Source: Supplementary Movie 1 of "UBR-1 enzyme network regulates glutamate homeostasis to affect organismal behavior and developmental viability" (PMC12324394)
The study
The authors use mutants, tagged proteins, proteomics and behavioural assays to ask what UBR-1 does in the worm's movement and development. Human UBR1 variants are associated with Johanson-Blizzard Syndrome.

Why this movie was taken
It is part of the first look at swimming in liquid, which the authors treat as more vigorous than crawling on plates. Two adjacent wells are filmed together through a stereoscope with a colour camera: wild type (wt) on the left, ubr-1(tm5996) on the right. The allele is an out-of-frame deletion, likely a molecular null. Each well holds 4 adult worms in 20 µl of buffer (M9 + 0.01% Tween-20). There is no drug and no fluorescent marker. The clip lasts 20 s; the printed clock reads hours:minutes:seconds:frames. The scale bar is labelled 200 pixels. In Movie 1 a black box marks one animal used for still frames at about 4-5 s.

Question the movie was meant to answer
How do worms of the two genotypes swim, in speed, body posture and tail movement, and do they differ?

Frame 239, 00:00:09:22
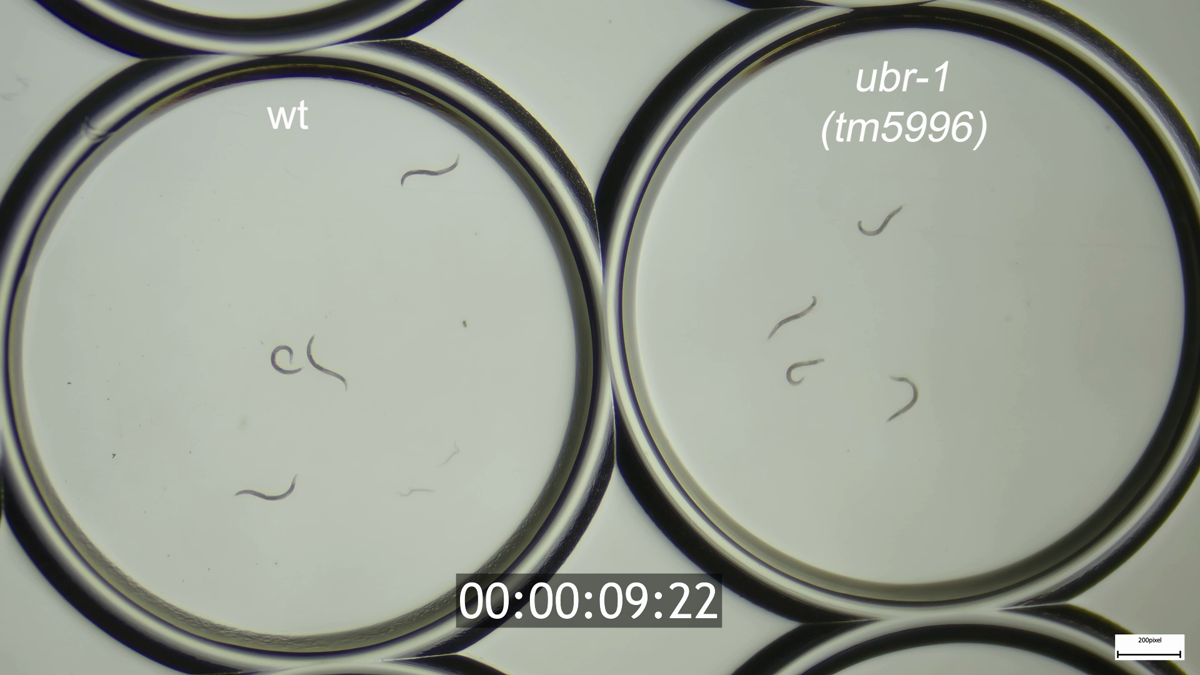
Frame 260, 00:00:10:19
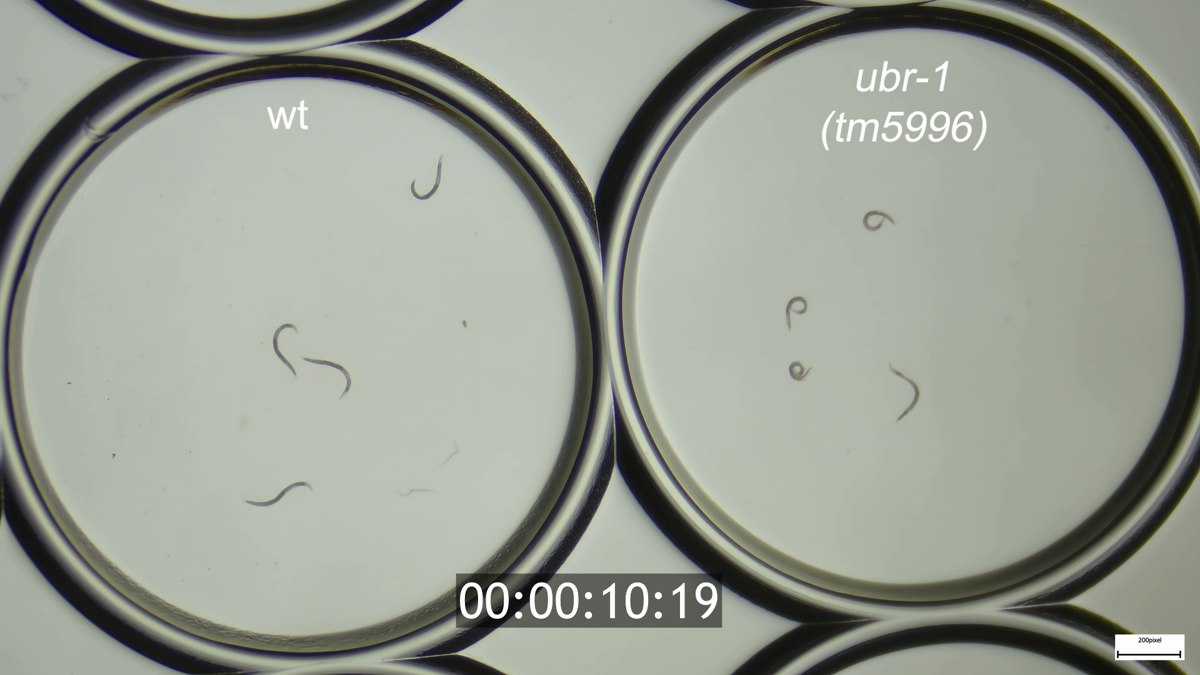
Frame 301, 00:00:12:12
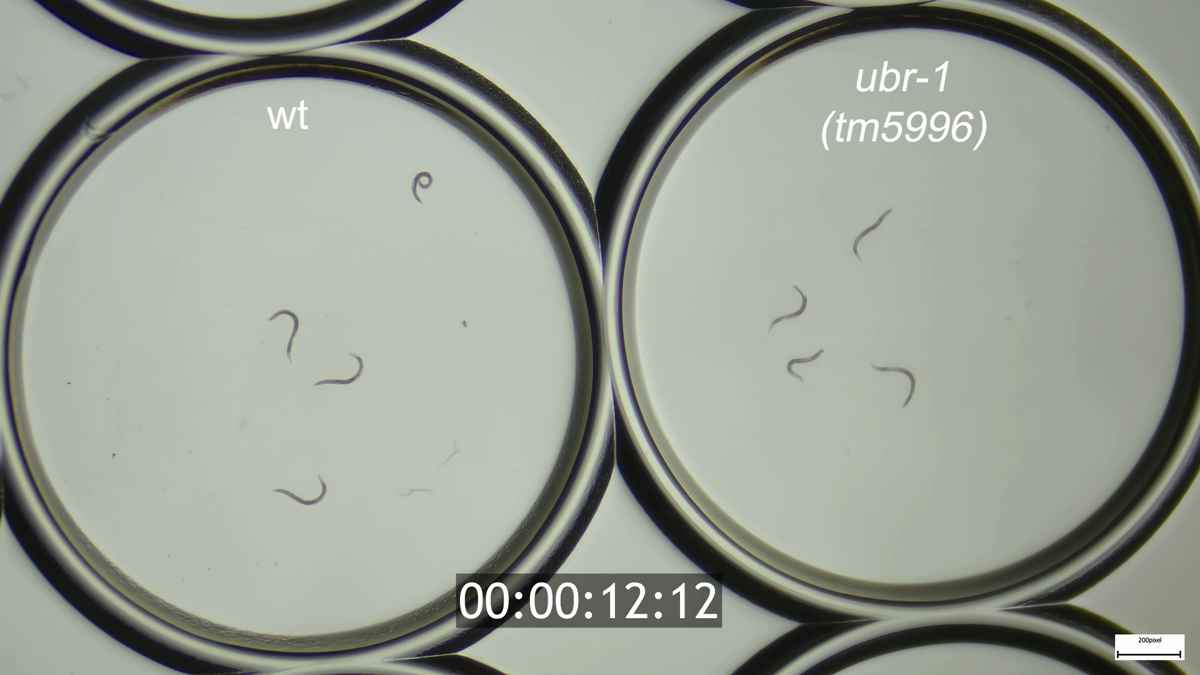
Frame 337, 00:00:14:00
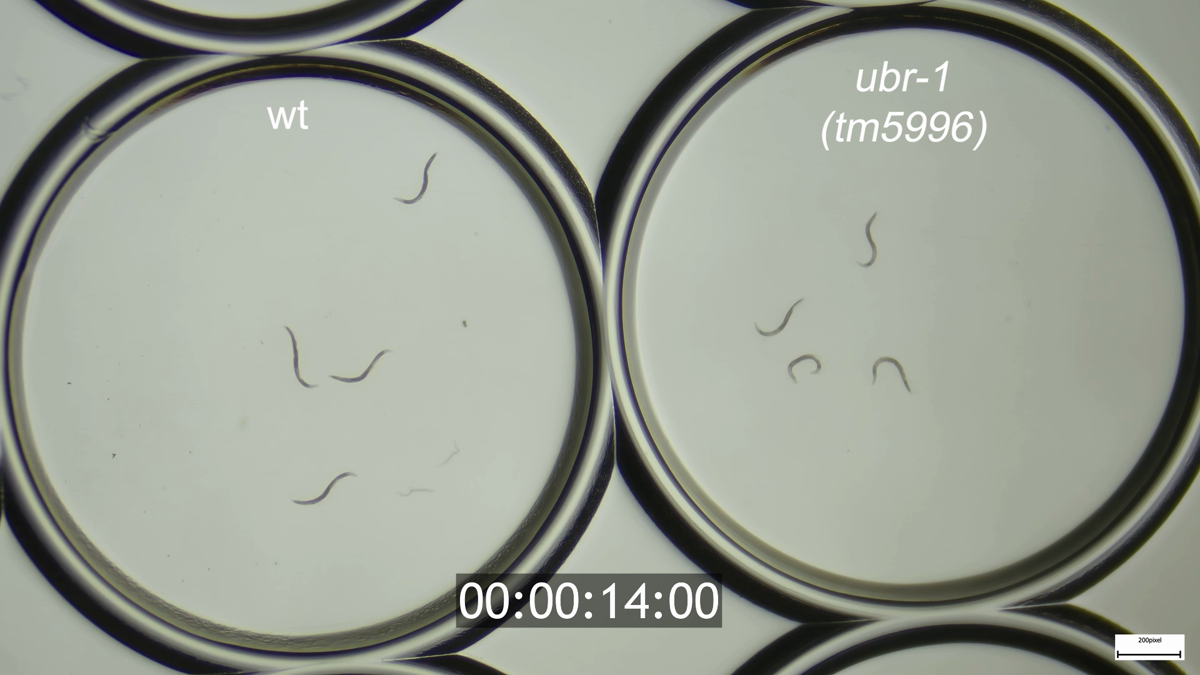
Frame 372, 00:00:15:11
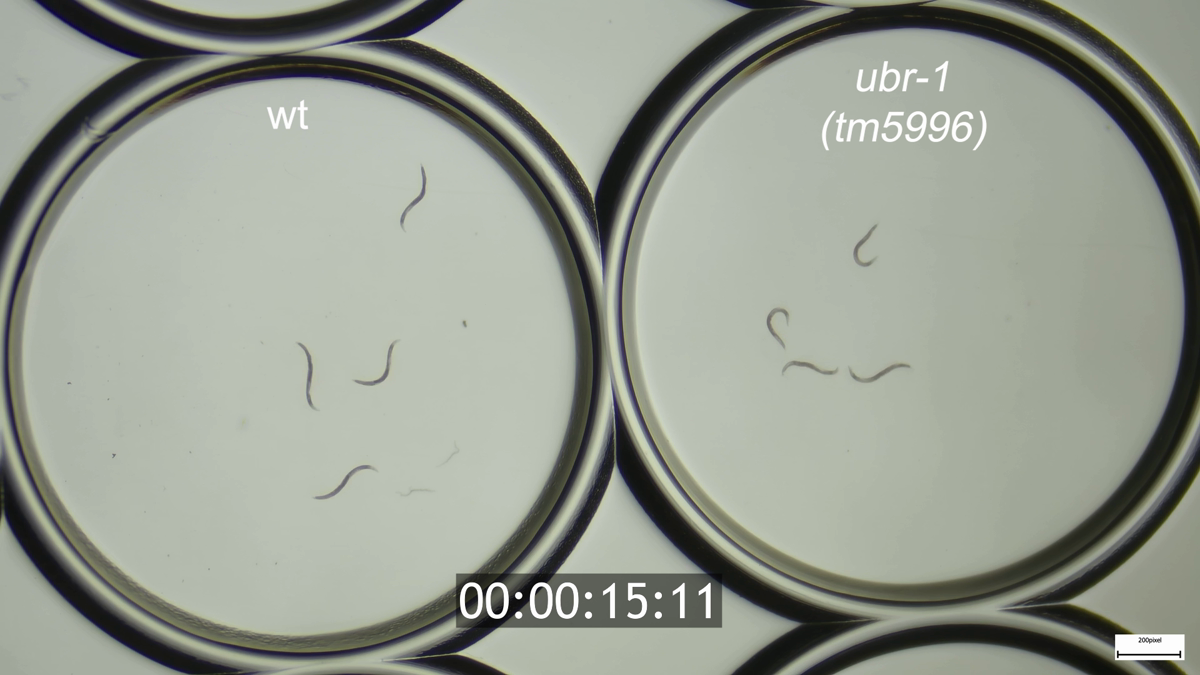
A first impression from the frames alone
The tail stays contracted on one side for about 8 s while the head keeps alternating. Seen: the tail hooks to one side at about 9 s and keeps that side until about 17 s. From about 12 s the head swings both ways roughly once per second and repeatedly closes and opens a ring against the fixed tail. No wild-type worm shows a comparable hold. Known: body bends need cholinergic excitation on one side with GABAergic relaxation of the other, and local proprioceptive coupling normally passes the wave to the tail. Inference: the rhythm generator and anterior muscle work, while posterior muscle is latched by excess excitation or missing inhibition. Because the hook fades, this is a reversible functional state and not fixed damage or a deformity. It is one animal.

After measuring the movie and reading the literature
Swimming mutant worm's tail sticks while head beats
In two short swimming movies, 5 of 8 ubr-1 mutant worms and 0 of 8 wild-type worms kept the tail bent to one side for at least a second while the head changed sides two or more times, and one mutant did so for several seconds.

The test that would settle the cause, imaging motor neurons or muscle during a hold, cannot be run on this movie; mechanism below is inference.

A swimming worm passes alternating bends from head to tail. In one ubr-1 worm the rear stops taking part. Its tail region is bent to one side in 46/46, 18/18 and 92/92 measurable frames of 203-248, 290-307 and 318-416. The longest gap-free run is 3.6 s. During 318-416 the tail hardly varies while the head changes side eight times. Coils hide the rest; the ends were followed by eye, giving about 9 s overall. The tail then straightens, so it is no deformity. The bend is not frozen: it spreads forward, and at 290-307 the tail tip itself is slightly reversed.

Across both movies, 6 of 8 mutants and 0 of 8 wild types hold the tail for 1 s or more (5 of 8 with a wider tail window). With the head changing side at least twice it is 5 of 8 against 0 of 8. Wild types reverse and coil, yet their longest gap-free run is 0.83 s. Only 2 of 8 mutants exceed 2 s and only the focal worm exceeds 3 s. Two wells per genotype and 20 s clips do not give a population rate.

I favour, at about 45%, a transient kinker-like state: forward rhythm in front, an uncleared tail-started bend behind. In the focal worm that bend crosses the body several times more slowly than in wild-type reversals. UBR-1 acts in reversal premotor interneurons, and ablating premotor interneurons opposes head and tail bends. Against it: a tail-led bend goes with the hold in only 3 of 6 worms; the focal worm was hardly moving backward; slow spread is less marked in another mutant; and the published ubr-1 reversal is stiff rather than hooked. Weak transmission to the tail, a muscle latch and contact remain possible. The first reader's latch is disfavoured by the moving bend, and by the paper's lack of UBR-1 in GABA motor neurons and partial rescue from interneurons, but not excluded.

The paper already reports uncoordinated swimming tails and marks a bent tail in Fig 1B over 0.4 s. New here are the durations, the concurrent head beating and the wild-type count. It extends a known phenotype.

Deciding test: image posterior A and B neurons in singly housed swimming ubr-1 worms. One-sided A activity during a hold would support this; silent A neurons with sustained B or muscle activity would refute it.

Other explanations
1. Weak wave transmission to the tail, about 20%. For: ubr-1 tail/head amplitude is often low (0.35-0.62 in 8 fragments; the focal value 1.15 is contaminated by end swaps). Against: wt overlaps widely (0.47-0.80), and the focal tail is strongly bent, not limp.

2. Posterior muscle latched by excess excitation or lost GABA inhibition (first reader), about 15%. For: a one-sided hold that fades. Against: the bend moves along the body and forward waves partly overwrite it; the paper finds no GFP::UBR-1 in GABA motor neurons and partial rescue from Pglr-1. Not excluded by the movie.

3. Mechanical (self-contact, neighbour, wall or floor), about 10%. For: the focal worm starts against a neighbour, coils, and meets another worm at about 406-430; track 18 lies beside the well wall. Against: the hold continues over 318-400 with no neighbour touching, and holds occur in six worms.

4. Tracking or head/tail error, about 3%. Against: constant sign in 92 of 92 measured frames and visible by eye.

5. The same thing in wt: not supported by 0 of 8. The same measurement did catch wt reversals; their longest gap-free run was 20 frames (0.83 s). A gap-bridged 64-frame wt run (52% measured) is a coil opening and re-forming, without a tail hook under a beating head. Coiled frames are unmeasured in both genotypes.

The remaining roughly 7% is none of these.

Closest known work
Nearest for the phenotype: PMC12324394 (opened in passages), the source. Same: bent, uncoordinated tail in swimming ubr-1 worms. Left as new: holds of 1 s or more, head alternation during them, the 0 of 8 wt comparison, and one multi-second case.

Nearest for the posture: PMC5780044 (opened in passages). Premotor-interneuron ablation gives kinked posture, opposed head and tail bends and head oscillations that do not propagate; mid-body A-neuron ablation uncouples head oscillation from slow tail-led bending. Differs: ablation on plates, against a transient state in a ubr-1 mutant in liquid.

PMC5931689 (opened in passages): ubr-1 gives stiff, under-bent, longer reversals on plates with synchronous posterior A neurons; forward bending little changed. Differs: one-sided rear bend carried into forward beating, in liquid.

PMC11961118 (opened in passages): restates the stiff reversal; no swimming tail hold found.

PMC4102393 (not opened, abstract only): CeleST swim measures that could score this.

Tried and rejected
Head/tail swap: tested by width, brightness, wave direction and net travel; automatic assignment failed for the focal worm and was replaced. Gap-bridged hold lengths rejected because they invent continuity across coils; gap-free runs used. Frozen frames: one near-duplicate frame in the ubr-1 well (216), too few to explain the hold. Wild-type coil as an equivalent: rejected on viewing. Fixed deformity: rejected, the tail straightens by about 432. The p values (0.004 and 0.007) are by track fragment, not worm, with two wells per genotype, so descriptive only.

Not run: plate movies, singly housed worms, other alleles or rescue in liquid, calcium imaging, dorsal versus ventral side. The first two-worm contact (before about frame 107) is unmeasured.

